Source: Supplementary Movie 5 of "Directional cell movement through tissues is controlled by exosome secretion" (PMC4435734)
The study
The authors ask what role secretion from late endosomes, including release of the small vesicles called exosomes, plays in the movement of cancer cells. They interfere with this secretion in human HT1080 fibrosarcoma cells and film the cells in chick embryos and in culture dishes.

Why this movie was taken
It is part of the live imaging of endosomes together with adhesions in cultured cells. One HT1080 cell is shown, stably expressing mCherry-CD63 (red, a marker of multivesicular endosomes, the compartments that contain exosomes) and GFP-paxillin (green, a marker of cell-matrix adhesions). The label "Sc" is the paper's abbreviation for the scrambled control, that is, no gene targeted. The cell sits on a glass-bottom dish coated with fibronectin (1 µg/ml) at 37 °C. Single panel, laser scanning confocal, 63x oil objective, one frame every 7 s for 30 frames (about 3.4 min). No scale bar or clock is visible in the frames examined. The white arrow and arrowhead were added by the authors.

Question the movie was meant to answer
Where are the CD63-marked compartments in the cell, how do they behave over time, and what is their spatial relation, if any, to paxillin?

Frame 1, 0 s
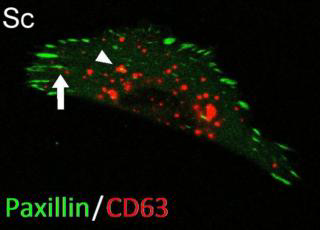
This fibrosarcoma cell grips fibronectin through integrin adhesions, where paxillin acts as a scaffold linking integrins to signalling proteins and actin. Its late endosomes take in membrane proteins such as CD63 and bud small vesicles into their lumen. In other work, these multivesicular endosomes ride microtubules and either fuse with lysosomes, degrading their cargo, or fuse with the plasma membrane, releasing the vesicles as exosomes. Exosomes can carry fibronectin and integrin ligands, so release near adhesions could help the cell hold its substrate. This control cell, with secretion intact, tests whether the two systems meet.

The cell is spread and well anchored: long paxillin plaques lie at both ends and along the convex edge, probably aligned with actin bundles under tension, while finer dots on that edge may be young adhesions. The opposite edge has few, as expected of a margin held taut between anchored ends. CD63 compartments gather mostly around the dark, probably nuclear, region, some large or clustered, with a few small ones farther out. One sits near the inner end of an adhesion (arrow), and paxillin signal overlaps a CD63 cluster deeper in the cell (arrowhead). Whether that overlap means paxillin on endosomes or mere stacking within the optical section, and which way the cell is moving, one frame cannot say.

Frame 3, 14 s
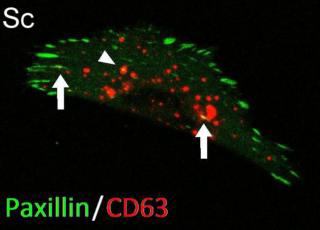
The adhesions hold still while the endosomes shift around them, so contact between the two is set by endosome traffic. Over 14 s the large paxillin plaques barely change, whereas CD63 compartments move in different directions: one in the narrow end backs toward the cell body, mostly in the first 7 s, while another edges toward the opposite adhesive end. Such mixed, uneven movement is typical of opposing motors, probably dynein and kinesin on microtubules.

At the inner end of the first arrowed adhesion, CD63 signal now overlaps paxillin and persists in both later frames, suggesting an endosome has reached it. The newly arrowed paxillin streak beside the largest CD63 compartment was already there, but CD63 overlaps it more by 14 s. The arrowhead cluster has become more compact and shifted slightly, carrying its paxillin signal along, which favours paxillin on the endosome over chance stacking. No fusion or release is visible.

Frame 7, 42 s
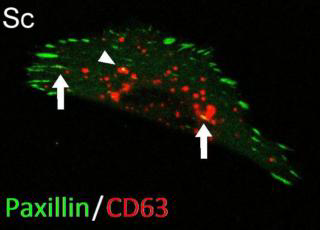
The endosomes keep regrouping around adhesions that stay put, and the contact beside the largest CD63 compartment becomes closer. There, the paxillin streak holds its place while smaller compartments crowd against it from 21 s. Its CD63 overlap slackens at 21–28 s, then strengthens by 42 s as the large compartment stretches toward it. The neighbours rearrange from a row into a tighter group. Tethering or motor pulling could shape such contacts, but touching compartments are not proof of membrane fusion.

The endosome in the narrow end moves sharply toward the cell body by 21 s, then works its way back out over the next 21 s. This reversal strengthens the case for opposing microtubule motors.

At the first arrowed adhesion, CD63 overlap dips at 28 s but recovers by 35–42 s at almost the same inner site, so this endosome is probably being held there, not passing by. At the arrowhead, CD63 compartments spread sideways around a paxillin spot that barely moves, so my earlier inference that the endosome carries paxillin is less secure: a fixed adhesion beneath remains possible.

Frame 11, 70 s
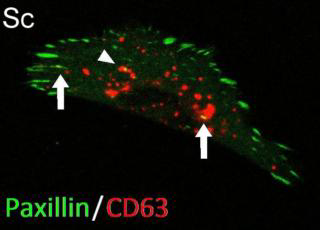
Paxillin at the arrowhead now travels with a CD63 endosome, so an anchored adhesion lying beneath it becomes a poor explanation. By 56 s one endosome pulls away from its neighbours toward the adhesive edge carrying the paxillin spot, and no spot is left at the old site. It stays there at 63 s, then returns by 70 s with paxillin signal still on it, while the peripheral plaques hold still. This restores my first reading: some paxillin probably rides on the endosome, either bound to its cytosolic face or, less certainly, inside its vesicles.

The streak beside the largest CD63 compartment behaves differently. It stays fixed while that compartment is pressed against it, with the strongest overlap at 49 s, as expected of an anchored adhesion receiving an endosome.

At the first arrowed adhesion, the CD63 spot slips slightly outward by 63 s and partly back by 70 s, and the brightest paxillin point shifts with it, so this endosome may also carry or concentrate paxillin. A fainter CD63 signal appears over the adhesion's outer part at 70 s.

The endosome in the narrow end moves outward mostly by 49 s, then lingers beside the inner end of a terminal adhesion, which could mean docking there. No release is visible.

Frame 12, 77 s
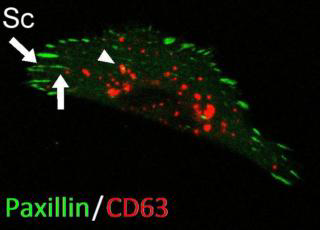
Two endosome contacts with anchored adhesions loosen within the same 7 s while the adhesions stay put, so the contacts look transient and the plaques do not depend on them over seconds. At the first arrowed adhesion, CD63 overlap at the inner part has largely gone. The paxillin streak keeps its shape but loses its brightest point along with the CD63, so that point probably belonged to the endosome. A separate endosome just beyond the inner tip keeps its brightness, and the plaques stay sharp, which argues against a general focus shift. A new arrow marks the outer part of this adhesion; its faint CD63 was already present at 70 s while the inner contact was still bright, so a simple slide outward is unlikely. The inner endosome may have left the thin focal plane, broken into dim carriers or fused with the membrane; 7 s sampling cannot separate these.

The largest CD63 compartment has rounded up and drawn back from its paxillin streak, which now shows much less overlap, as if a pull or tether had relaxed. At the arrowhead, paxillin stays with the CD63 endosome as it becomes more compact and changes orientation, further supporting paxillin on the endosome. The endosome in the narrow end still lingers beside its adhesion.

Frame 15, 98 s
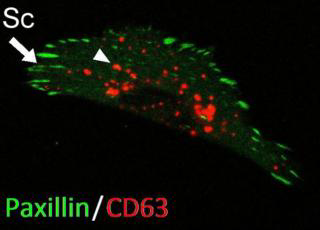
The endosomes are again remodelling around fixed adhesions, and the largest CD63 compartment becomes lobed beside its paxillin streak without regaining the overlap it had before drawing back. From 84–91 s it is continuous at this resolution with its neighbours, and together they border the inner side of the streak through 98 s, while CD63 signal over the streak itself stays low. The contact is now along an edge, which crowding or a local tether could hold; fusion between the compartments is not resolved.

A faint small endosome enters the wide adhesive end, moving outward between the terminal adhesions from 84 to 98 s, toward another that has stayed among them. This is a direct example of outward traffic to an adhesion-rich site.

At the arrowhead, the endosome swings into line with its neighbours by 84 s, then separates toward the adhesive end by 98 s, probably pulled by a motor. Its paxillin signal weakens along the way, so paxillin may be leaving its surface, or the endosome may be tilting out of focus.

The endosome beyond the first arrowed adhesion dims at 84 s and then reappears slightly farther inward, a warning that brief signal loss need not mean release. The endosome in the narrow end still lingers, consistent with docking.

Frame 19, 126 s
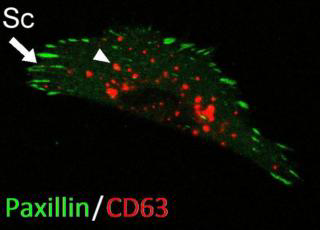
The largest endosome now stays along the edge of its paxillin streak while its neighbours keep moving, so this looser contact lasts through the interval. The compartment remains lobed on one side of the streak from 98 to 126 s, but CD63 over the streak does not return to its level before 77 s. Local tethering or crowding could hold it there; neither would show delivery of cargo to the adhesion.

Just beside it, a separate CD63 compartment stretches toward the narrow end at 105 s, and a smaller body stands apart by 112 s. That body probably continues outward to the taut edge by 126 s. Motor pulling could have split off a carrier, but two touching endosomes parting would look the same.

In the wide adhesive end, the small endosome moving between the terminal adhesions reaches farthest out at about 112 s, close to the one lingering there, then backs inward by 126 s. It shows a short visit without resolved release.

At the arrowhead, the endosome elongates by 112 s, then turns, with weak paxillin overlap still detectable, so complete loss of paxillin now seems less likely. One endosome drifts inward from the convex edge, and another appears nearby at 126 s, probably rising into focus or moving in quickly. The narrow-end endosome still lingers, and the peripheral plaques hold their positions.

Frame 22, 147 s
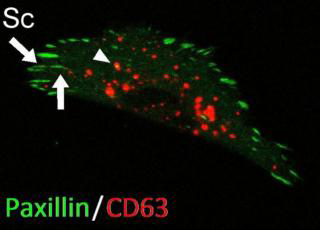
Paxillin on the arrowhead endosome becomes clear again, so its weakening after 84 s was probably a change of focus or orientation rather than lasting loss. From 133 s a distinct paxillin spot sits within the CD63 signal and stays there as the endosome elongates and tilts, again favouring association with the endosome itself.

At the first arrowed adhesion, CD63 signal brightens from 133 s along the thin, curved paxillin tail at the inner end, most clearly at 140 s where the new arrow points. It links the adhesion with the endosome just beyond, which hardly moves. The paxillin tail itself is no longer or brighter than before, so the change is in the CD63 membrane, not in adhesion growth: the endosome may be extending a thin tubule along the adhesion, or small carriers may lie between the two. Neither exchange nor release is resolved.

Elsewhere, traffic reverses: the endosome newly seen near the convex edge moves outward until 140 s, then retreats, and the body near the taut edge turns back inward, as expected of competing motors. The largest CD63 compartment stays beside its streak, and the narrow-end endosome still lingers.

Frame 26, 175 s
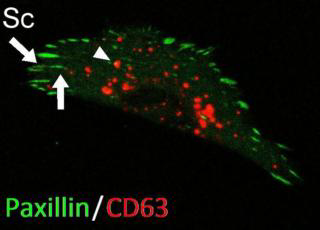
The adhesion embedded in the large CD63 group now gains a second endosome contact, because an endosome moves up to its other side. This neighbour stays round and separate until 161 s, then stretches toward the fixed paxillin streak by 168 s and is pressed against it at 175 s. Tethering or a motor pull could bring it there, but neither fusion nor cargo transfer is resolved.

Just beyond, CD63 signal stretches toward the narrow end at 154 s and a small body stands farthest out at 161 s, but this advance is not sustained, and another endosome moves back into the group.

The arrowhead endosome rounds up while its paxillin spot moves toward its rim and fades by 175 s. Two neighbours briefly overlap paxillin at 161–168 s, through shared association or by passing over small adhesions.

At the first arrowed adhesion, CD63 signal still runs along the paxillin tail toward the endosome beyond, more faintly and unevenly from 161 s, while the paxillin hardly changes. This link of tens of seconds would suit a thin membrane tubule or a few slow carriers. The narrow-end endosome still lingers.

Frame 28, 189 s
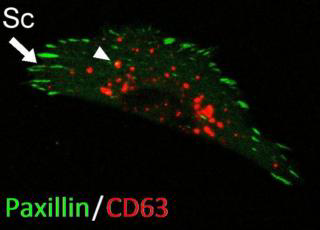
The second endosome leaves the adhesion embedded in the large CD63 group, so that contact was short while the first one holds. The newcomer is still pressed against the paxillin streak at 182 s, but by 189 s it has probably moved toward the taut edge as an elongated body, as if pulled by a motor. The streak keeps its place and shape, and the largest CD63 compartment stays against its other side. Two endosomes meeting the same adhesion can thus differ in how long they stay, perhaps because only one is tethered.

At the arrowhead, paxillin brightens again on one side of the CD63 endosome, so its fading at 175 s was probably not lasting loss. A patch on one side would suit paxillin held in a local domain, though its face of the membrane is unresolved.

At the first arrowed adhesion, the CD63 link along the paxillin tail is still present at 182 s and has faded by 189 s, while the adhesion and the endosome beyond it both remain. A tubule could have retracted or the carriers moved on. The narrow-end endosome still lingers, and no release is resolved.

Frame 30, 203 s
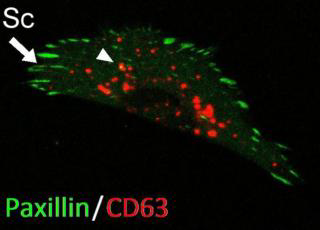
The arrowhead endosome heads back toward the cell body and its neighbours, mostly by 196 s, and takes its paxillin along. The CD63 compartment lengthens as it nears the adjacent endosome, and the paxillin patch stays on the side facing away from that neighbour through 203 s. Shared movement across repeated reversals makes chance overlap with a fixed adhesion unlikely, although cytosolic face and lumen remain indistinguishable.

In the large group, the CD63 compartment still borders its immobile paxillin streak, while the body that left the streak's other side rounds up near the taut edge and edges toward the narrow end, suggesting a relaxed pull rather than lasting elongation. The endosome beyond the first arrowed adhesion is again a compact CD63 body with no clear link to the plaque, though both remain in place.

The narrow-end endosome still lingers. By the last frame, this control cell has shown mobile endosomes meeting stable adhesions, sometimes for long periods, but no resolved release.

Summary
This control fibrosarcoma cell holds fibronectin through stable paxillin adhesions while CD63 endosomes move among them, probably on microtubules driven by opposing motors. From 0 to 203 s the large peripheral plaques barely change, so endosome traffic largely decides when the two meet. Most CD63 compartments stay in groups around the dark, probably nuclear, region, where they stretch, touch, part and reverse.

One endosome in the narrow end moves inward by 21 s, returns by about 49 s, then lingers near a terminal adhesion. Another ventures among the adhesions of the wide end at 84–112 s and backs away. At the first arrowed adhesion, CD63 overlap lasts from 7 to 70 s and is largely gone at 77 s; CD63 then links the adhesion's inner tail with a nearby endosome from 133 to 182 s. The largest CD63 compartment overlaps a fixed paxillin streak most strongly at 42–70 s, draws back at 77 s, and afterwards only borders it. At the arrowhead, paxillin travels with an endosome from 56 s, with its signal fading and returning. Secretion is not resolved.

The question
The movie answers it partly. Location and behaviour are clear: CD63 compartments lie mainly in the cell's interior, with a few near adhesions, and shift and regroup within seconds (0, 70, 98, 175 and 203 s). CD63 reporters in HT1080 cells also overlap a lysosome marker (PMC7190671), so not every compartment need be a secretory multivesicular endosome.

Their relation to paxillin takes two forms. Some endosomes contact fixed adhesions for about a minute (7–70 s at both arrowed sites), or border them for longer at the streak (91–203 s). At the arrowhead, paxillin probably rides on an endosome, because the two signals move together (56–70 and 196–203 s) and no paxillin stays at the vacated site. Overlap in one optical section shows neither molecular binding nor cargo delivery. One control cell cannot show whether secretion affects adhesions.

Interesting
Paxillin moves with the arrowhead endosome, often as a patch on one side. Spill-over from CD63 is unlikely, since most equally bright compartments show none. It could be recruited to the cytosolic face or packaged inside; in breast cancer cells, Rab7 late endosomes help route phosphorylated paxillin to autophagosomes (PMC5458201). I am fairly confident of the association, not of its location. GFP dims in acid, so a visible signal slightly favours the cytosolic face; immuno-electron microscopy or protease protection of isolated endosomes could decide.

Two distant contacts lose overlap in the same interval (70–77 s), while plaques stay sharp. At the first arrow, the brightest paxillin point shifts with CD63 at 63 s and disappears with it, so that endosome may carry paxillin too. Departure, a small change in height and fusion remain possible. Faster three-dimensional imaging, with many contacts timed, would test whether losses are coordinated or coincidental.

The narrow-end endosome returns almost to its starting place and lingers there, suggesting a local capture site. Confidence is low, from one endosome in a confined space. TIRF imaging of pH-sensitive CD63 with labelled microtubules could show whether it is held there and whether it fuses.

